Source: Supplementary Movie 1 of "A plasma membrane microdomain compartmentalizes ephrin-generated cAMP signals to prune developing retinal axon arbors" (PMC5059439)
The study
The authors grow pieces of embryonic mouse retina in culture and ask whether cAMP signalling close to lipid rafts (cholesterol-rich membrane domains), or away from them, matters for how retinal ganglion cell axons respond to the guidance molecule ephrin-A5.

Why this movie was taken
It compares axons in which cAMP is buffered in different places. Retinas were electroporated at E13.5. Four DIC (transmitted light, no fluorescence) panels, left to right: Ctrl (cAMP signalling not altered); Lyn-cAMP sponge (cAMP buffer targeted to lipid rafts); cAMP sponge-Kras (buffer at the membrane but excluded from rafts); Lyn-mutated cAMP sponge (raft-targeted, cannot bind cAMP). One image every 2 min, 40x objective; clock in h:min, 00:00 to 01:30. Control medium flows for the first 30 min, then medium with ephrin-A5 for 1 h (blue label). No scale bar seen in the frames supplied.

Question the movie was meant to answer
How do the axons and their growth cones behave before and during ephrin-A5 exposure, and does this differ between the four conditions?

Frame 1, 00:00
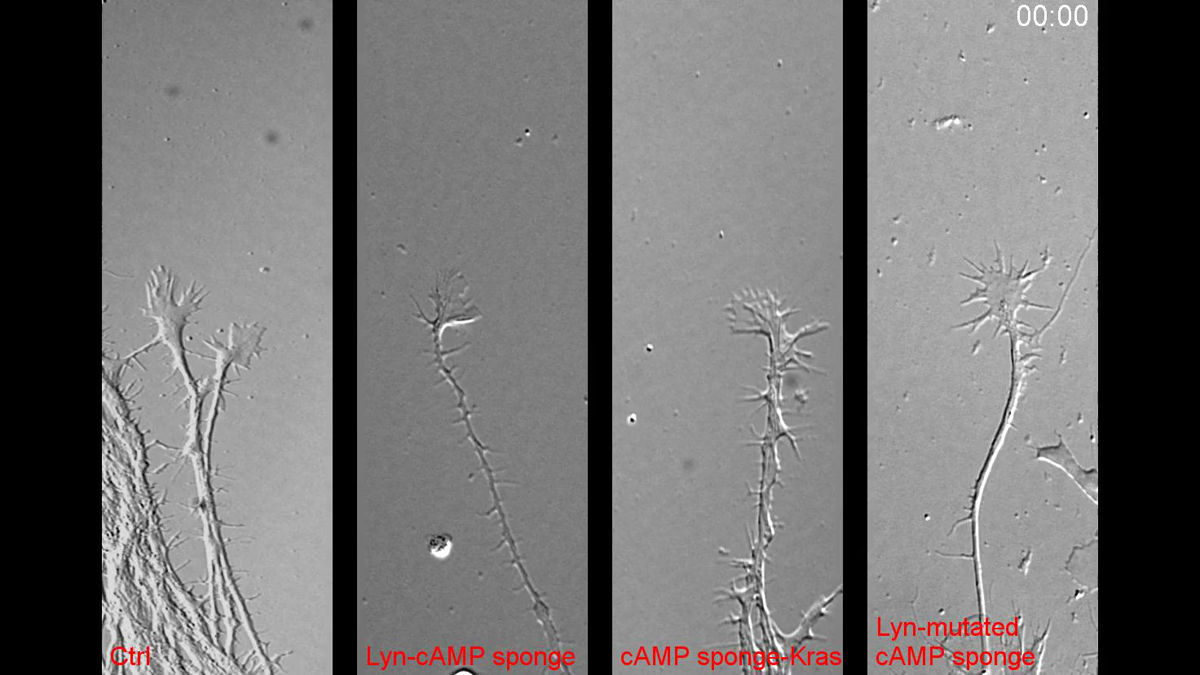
These are retinal ganglion cell axons growing out of embryonic retina, each led by a growth cone, the motile tip that senses guidance cues. In growth cones generally, actin polymerisation pushes out filopodia and thin lamellipodia, adhesion to the substrate resists actin's rearward flow, and microtubules advance behind to extend the shaft. Ephrin-A5, which binds EphA receptors, normally repels retinal axons: RhoA-driven actomyosin contraction and loss of adhesion collapse the growth cone, and the axon often retracts. cAMP tunes such responses, and the sponges, by soaking it up in or outside rafts, test whether its location matters. The mutated sponge controls for simply placing a protein in rafts.

Ephrin-A5 is still absent, and the growth cones in all four conditions are spread and bristling with filopodia, as expected of adherent, exploring tips. Two control growth cones fan out beside a thick axon bundle, and the mutated-sponge axon ends in a broad, radially spiked one. The Lyn-sponge growth cone is more slender, and side protrusions line its shaft and the Kras shafts, but with so few axons this may be ordinary variation. Buffering cAMP in either place therefore has not prevented growth cones from forming. Whether they are advancing cannot be told from one frame, and DIC reveals neither cAMP nor sponge expression.

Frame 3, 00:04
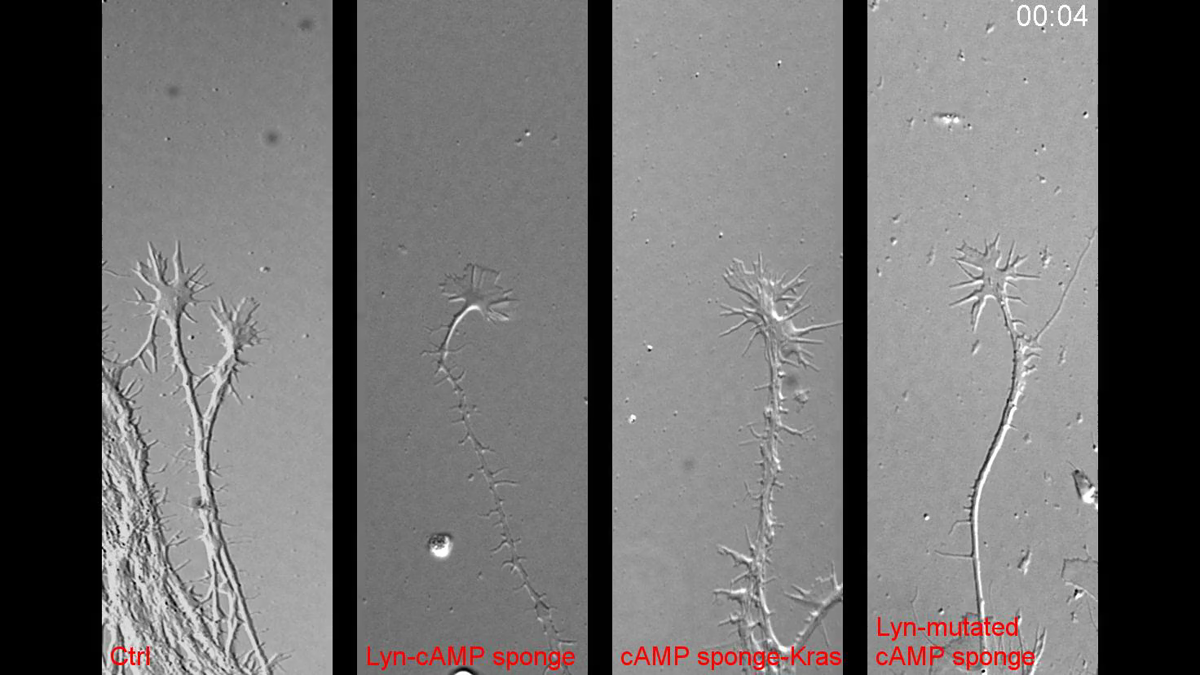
All four conditions show axons extending before ephrin-A5 arrives, so neither raft nor non-raft cAMP buffering has blocked outgrowth. Both control growth cones and the Kras growth cone have moved forward while reshaping their filopodia, probably through continuing actin assembly at the edge, with adhesion converting it into traction.

The Lyn-sponge axon shows the steps most clearly: its growth cone veers sideways, then opens into a broad fan, leaving behind a smooth, curved new length of shaft. Its earlier slenderness was therefore a passing shape rather than a sign of the sponge. In the mutated-sponge axon, the tip gains less ground, but the rear of the growth cone narrows into shaft. In both, microtubules probably enter the neck as the membrane behind the tip draws in, a step called consolidation.

A broad-ended process beside the mutated-sponge axon shrinks back, so some retraction occurs without ephrin-A5, although that process may not be an axon.

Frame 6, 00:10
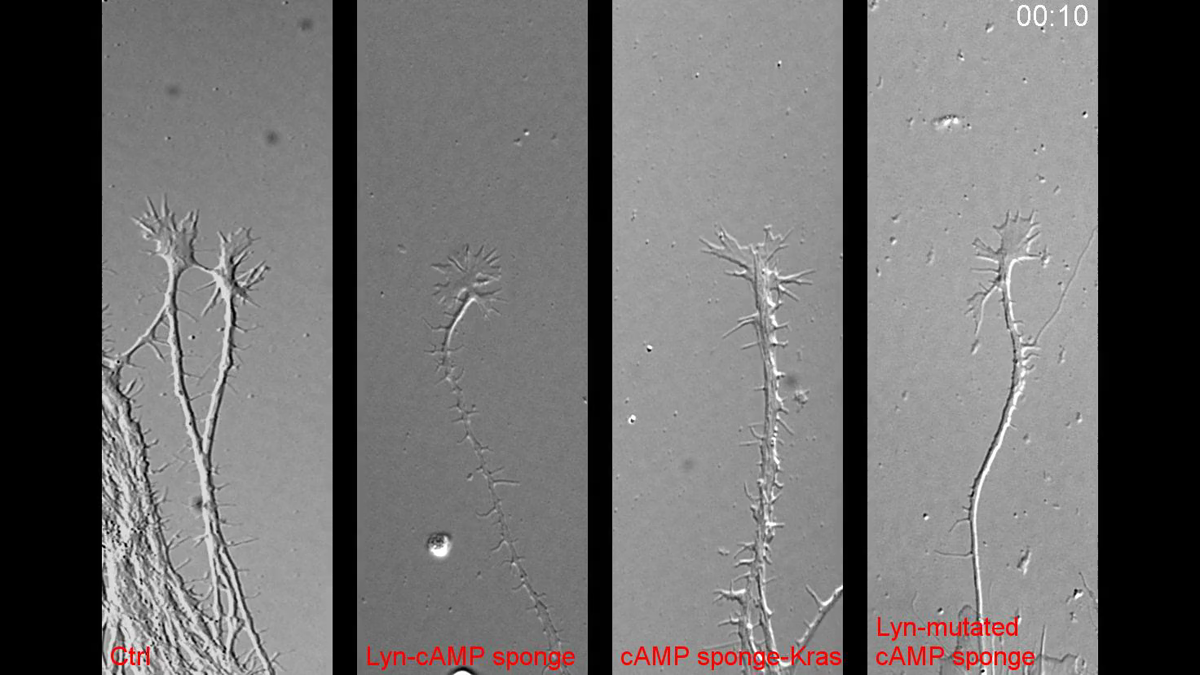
Axons in all four conditions keep growing without ephrin-A5, though not in step. Both control growth cones advance, the trailing one faster, so it nearly draws level. The two tips touch and are now joined by a thin bridge. Such contacts can precede bundling, but one touch does not show that. An older side process, anchored on the neighbouring axon bundle, stays put while its growth cone moves on, so it now springs from the shaft.

The Lyn-sponge growth cone gains less ground. It spreads a wide, smooth lamellipodial veil, then replaces it with radial filopodia, suggesting its actin alternates between branched sheets and bundles rather than stalling. The Kras growth cone narrows from behind into a straight shaft that keeps its filopodia.

The mutated-sponge axon lingers, then steps forward late: a thick core pushes into the former growth cone, probably microtubules and organelles, leaving a side lobe behind. Advance is thus episodic, so the Lyn axon's slowness cannot yet be blamed on raft cAMP buffering.

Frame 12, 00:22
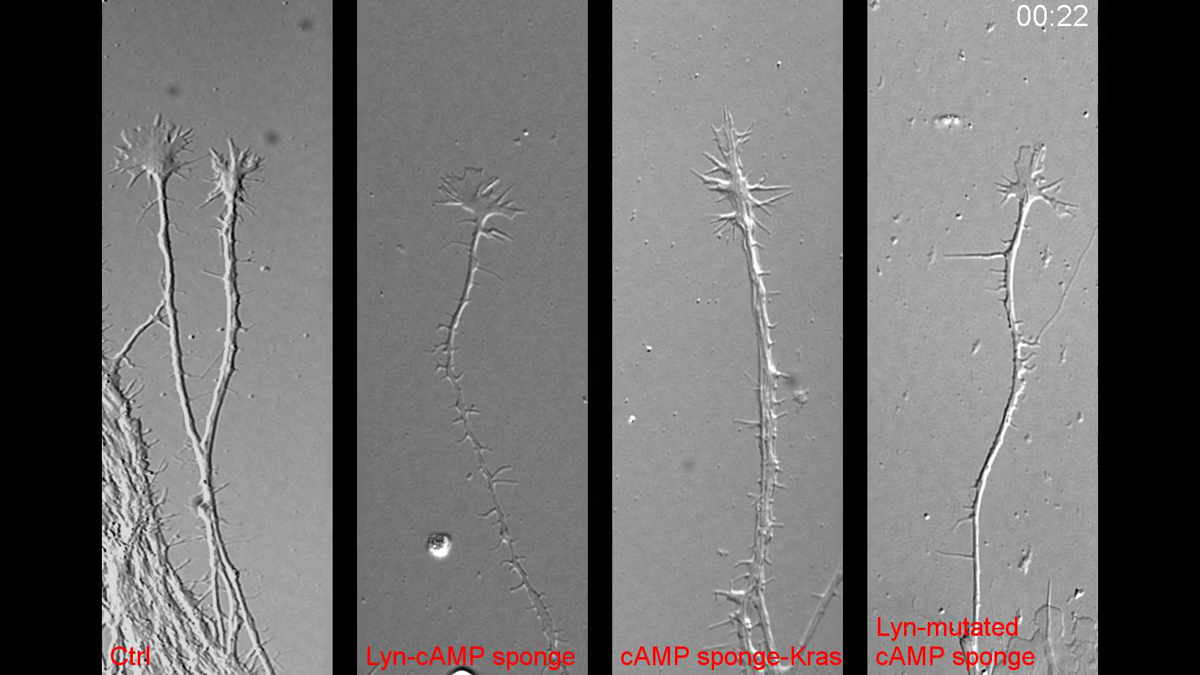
Without ephrin-A5, all four axons keep extending, and the Lyn-sponge axon now covers about as much ground as the controls. Its earlier slowness was therefore a pause, and raft cAMP buffering has not blocked basal growth. The Kras growth cone goes furthest, tapering from a broad fan to a spear with sideways filopodia, but single axons cannot rank the conditions. Farther back on its shaft, a cluster of filopodia opens on one side and then on both, probably a second growth cone using the first axon as its track.

The control growth cones break their contact, touch again and finally separate while both advance. The fork where their shafts part stays put, so they are not zippering into a bundle; adhesion between them is probably too weak or brief.

In the mutated-sponge axon, the lobe left behind briefly opens like a second growth cone, then shrinks away as the leading tip narrows, moves on and spreads again. Probably microtubules stabilised only the leading path. A filopodium just ahead of that abandoned site later lengthens into a long, straight spike, so consolidated membrane can still assemble actin bundles.

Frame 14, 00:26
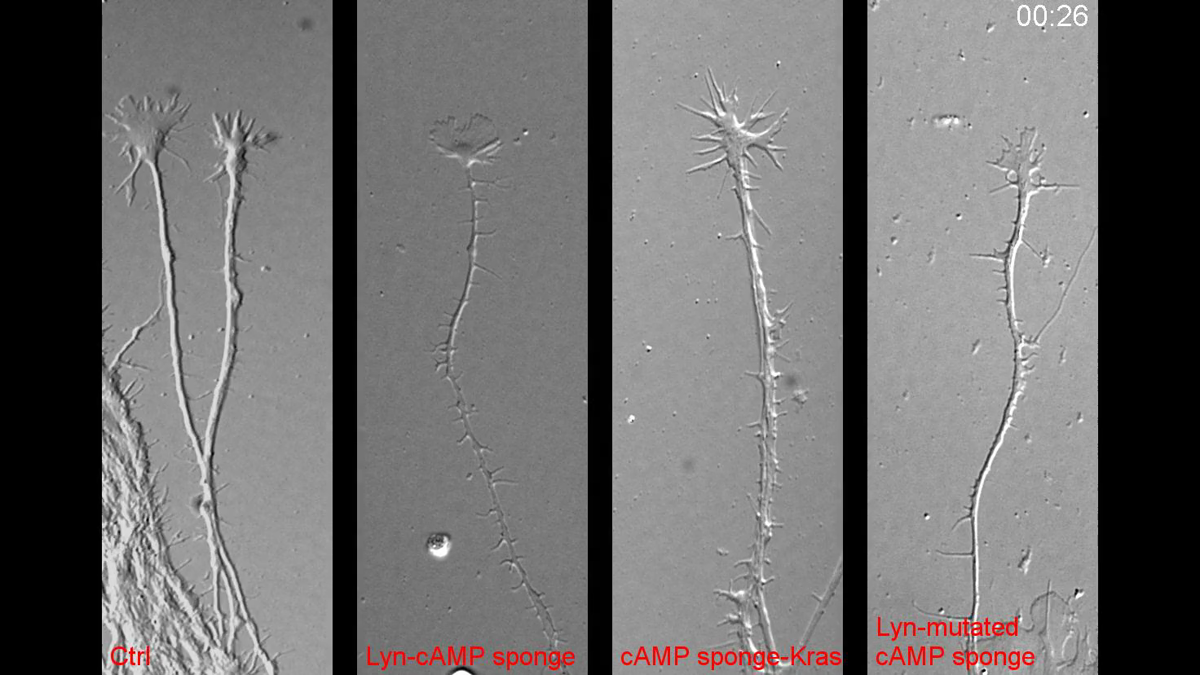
All axons still extend in control medium, which gives a baseline of growth just before ephrin-A5 is due at 00:30. The Lyn-sponge axon now makes one of the largest advances: its growth cone first pushes forward a pointed front, then reopens as a broad veil, leaving straight new shaft studded with short filopodia. This strengthens the view that raft cAMP buffering does not block basal growth. The Kras growth cone rounds from a spear into a radial star while its rear narrows into shaft. A tuft of filopodia farther back along that shaft seems to shift forward, possibly a second growth cone following the first axon.

Both control growth cones advance. The anchored side process loses its rearward link to the shaft and thins, now joining farther forward, probably because adhesion there gives way under tension.

The mutated-sponge axon gains less ground, and its long shaft filopodium shortens by roughly half, so that protrusion was exploratory and did not become a branch.

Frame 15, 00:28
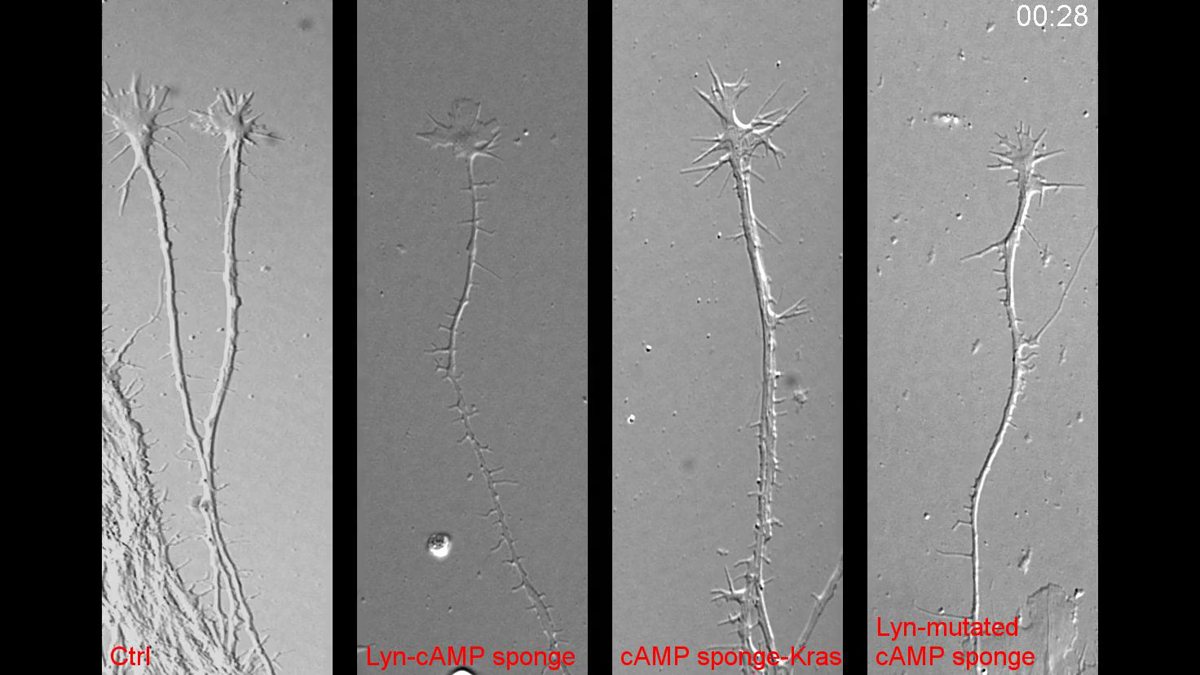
All four axons still explore in control medium, and this may be the last view before ephrin-A5 is due. Both control growth cones advance, and the right-hand one opens from a narrow, forward-pointing tuft into a fan, probably as actin refills the membrane between its filopodia. A thin strand lies along the shaft behind it, perhaps a trailing filopodium or retraction fibre still stuck to the substrate.

The Lyn-sponge growth cone pushes a rounded lobe forward while filopodia spread sideways, so its protrusion is unimpaired. The Kras tip gains little, but the tuft farther back gathers into a compact cluster of filopodia, with the shaft looking double behind it. This strengthens the idea of a second growth cone using the first axon as a track.

The mutated-sponge growth cone trades its ragged veil for separate filopodia and barely advances. Behind it, a lateral shaft filopodium lengthens and its base thickens, so a branch cannot be ruled out as firmly as I suggested.

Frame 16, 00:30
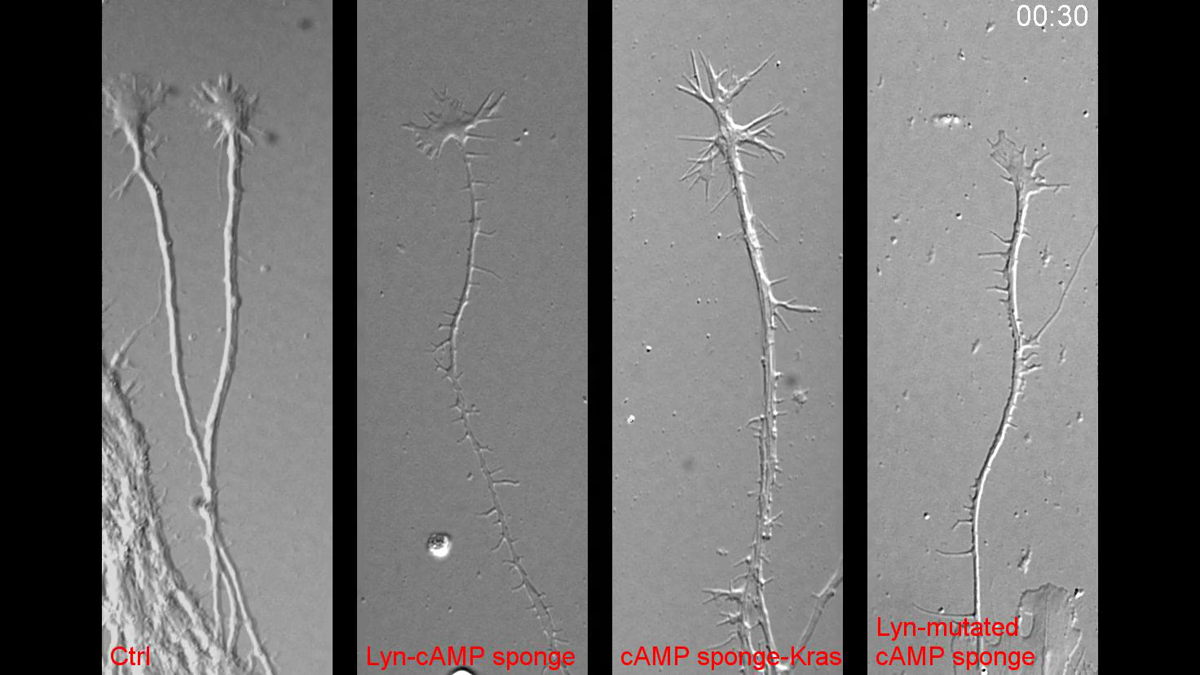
All four growth cones remain spread, and no ephrin-A5 label has appeared, so this is best read as the end of the baseline. The right control growth cone edges forward. The left one gains little, but its rear narrows into a slender neck, probably early consolidation, leaving a forked side process at its base. The control axons are slightly out of focus, so their apparent loss of fine filopodia is not evidence of collapse.

The Lyn-sponge growth cone replaces its forward lobe with filopodia on one flank and a ruffled veil on the other, redistributing its actin with little net advance. The Kras tip moves forward as its growth cone lengthens, and the tuft behind it creeps forward and sends out a longer filopodium, which fits a following growth cone, though a branch remains possible.

The mutated-sponge tip draws back slightly while forming a small veil. Its thickened lateral filopodium shortens, weakening the branch idea. Such brief pullbacks are part of the baseline.

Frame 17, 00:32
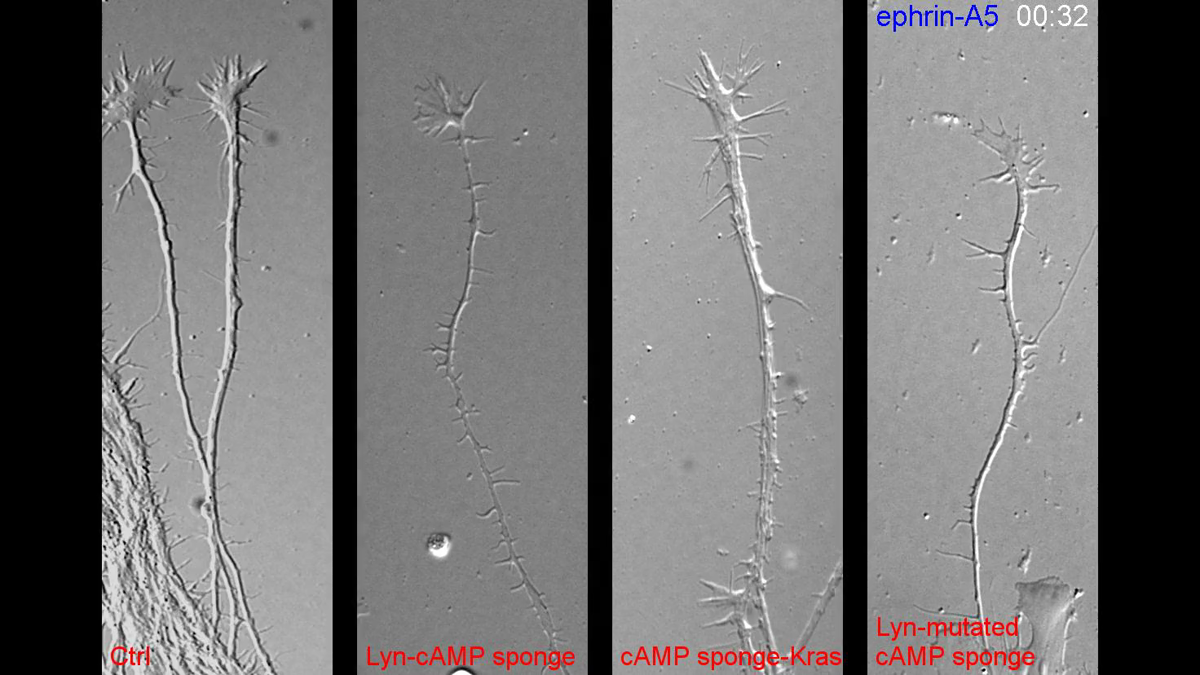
Ephrin-A5 is now flowing, but no growth cone has collapsed and no axon has retracted. The protein may only just be reaching the cells, and EphA receptors must still cluster and signal to the cytoskeleton, so this is too early to compare conditions.

Both control growth cones edge forward with full filopodia. Sharper focus shows fine filopodia along their shafts and the axon bundle, supporting the view that their apparent loss at 00:30 was optical. The Lyn-sponge growth cone also advances, swinging its protrusions into a ruffled fan on one flank. The mutated-sponge tip more than recovers its small pullback and spreads new filopodia, while a lateral shaft filopodium lengthens again.

In the Kras axon, the leading tip holds its position as its side tufts become sparser. The presumed follower behind it loses most of its filopodia, leaving a pointed spur. This could be an early ephrin effect, but similar filopodial turnover occurred before ephrin-A5, so it needs to persist.

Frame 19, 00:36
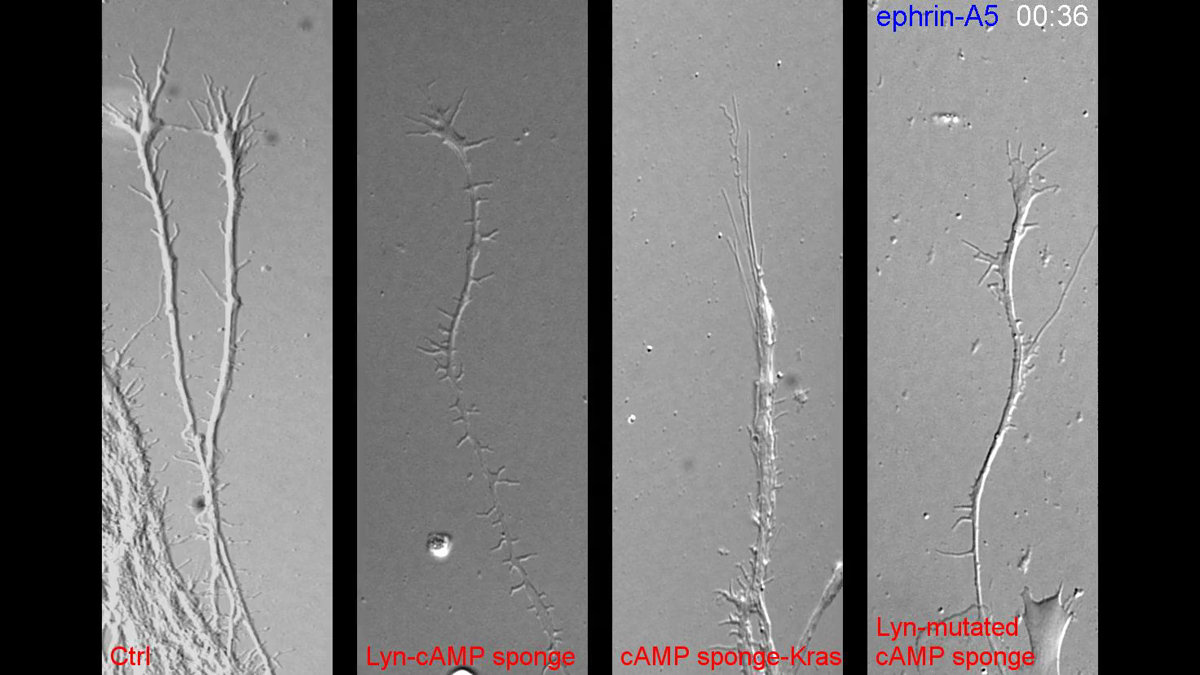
Ephrin-A5 is now driving growth cone collapse, and the Kras axon responds most strongly. Its growth cone first narrows as its filopodia bend forward and the spur on the shaft disappears; then, within about two minutes, the axon tip withdraws a long way. It leaves thin strands along its former path, probably retraction fibres still stuck to the substrate. This fits RhoA-driven actomyosin contraction overcoming adhesion, and makes the filopodial thinning at 00:32 look like an early response.

The other growth cones lose their spread membrane but keep filopodia. Both control tips condense into narrow cores with long filopodia while a thin bridge links them. The Lyn-sponge fan shrinks to a small tuft and the mutated-sponge tip tapers, both with only slight pullback. Lamellipodial loss without axon withdrawal suggests an early stage of collapse, but it exceeds baseline reshaping mainly by its near-synchrony. Raft cAMP buffering has therefore not abolished an initial response; whether the Lyn axon goes on to retract is the test.

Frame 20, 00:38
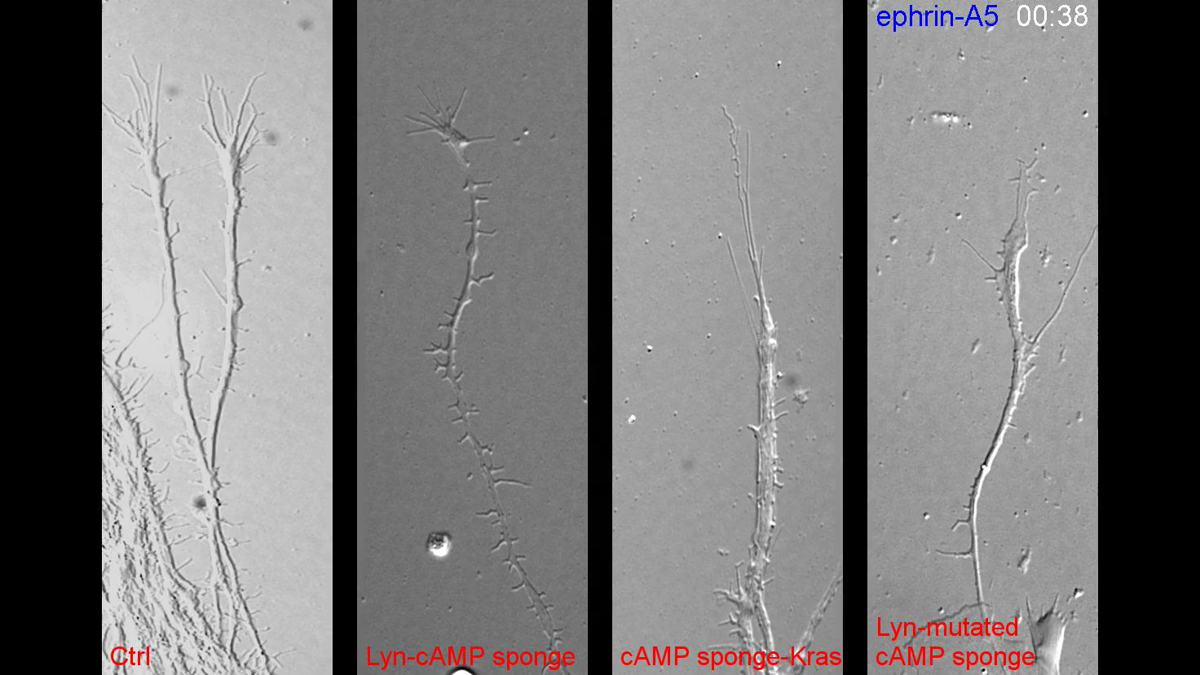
Ephrin-A5 collapse is now progressing to withdrawal in the mutated-sponge axon: its core draws back, leaving two thin, ragged strands where its tip had been, probably retraction fibres. The filopodial cluster along its flank also thins. As this sponge cannot bind cAMP, a protein placed in rafts does not by itself prevent the response. A broad lamella nearby, probably of a non-neuronal cell, pulls back too, but other processes beside this axon withdrew in control medium, so ephrin-A5 need not be the cause.

Both control growth cones lose most of their remaining veil and become splayed filopodia on narrow necks, which slip back modestly. The bridge between them fades to a thread and its ends shift rearward, as if dragged by the shrinking growth cones. The Kras tip withdraws only a little more while some of its retraction fibres disappear, so its main recoil was brief.

The Lyn-sponge growth cone, in contrast, holds its place and fans out slender filopodia. This could mean that raft cAMP buffering blunts the response, but a delay in this one axon would look the same.

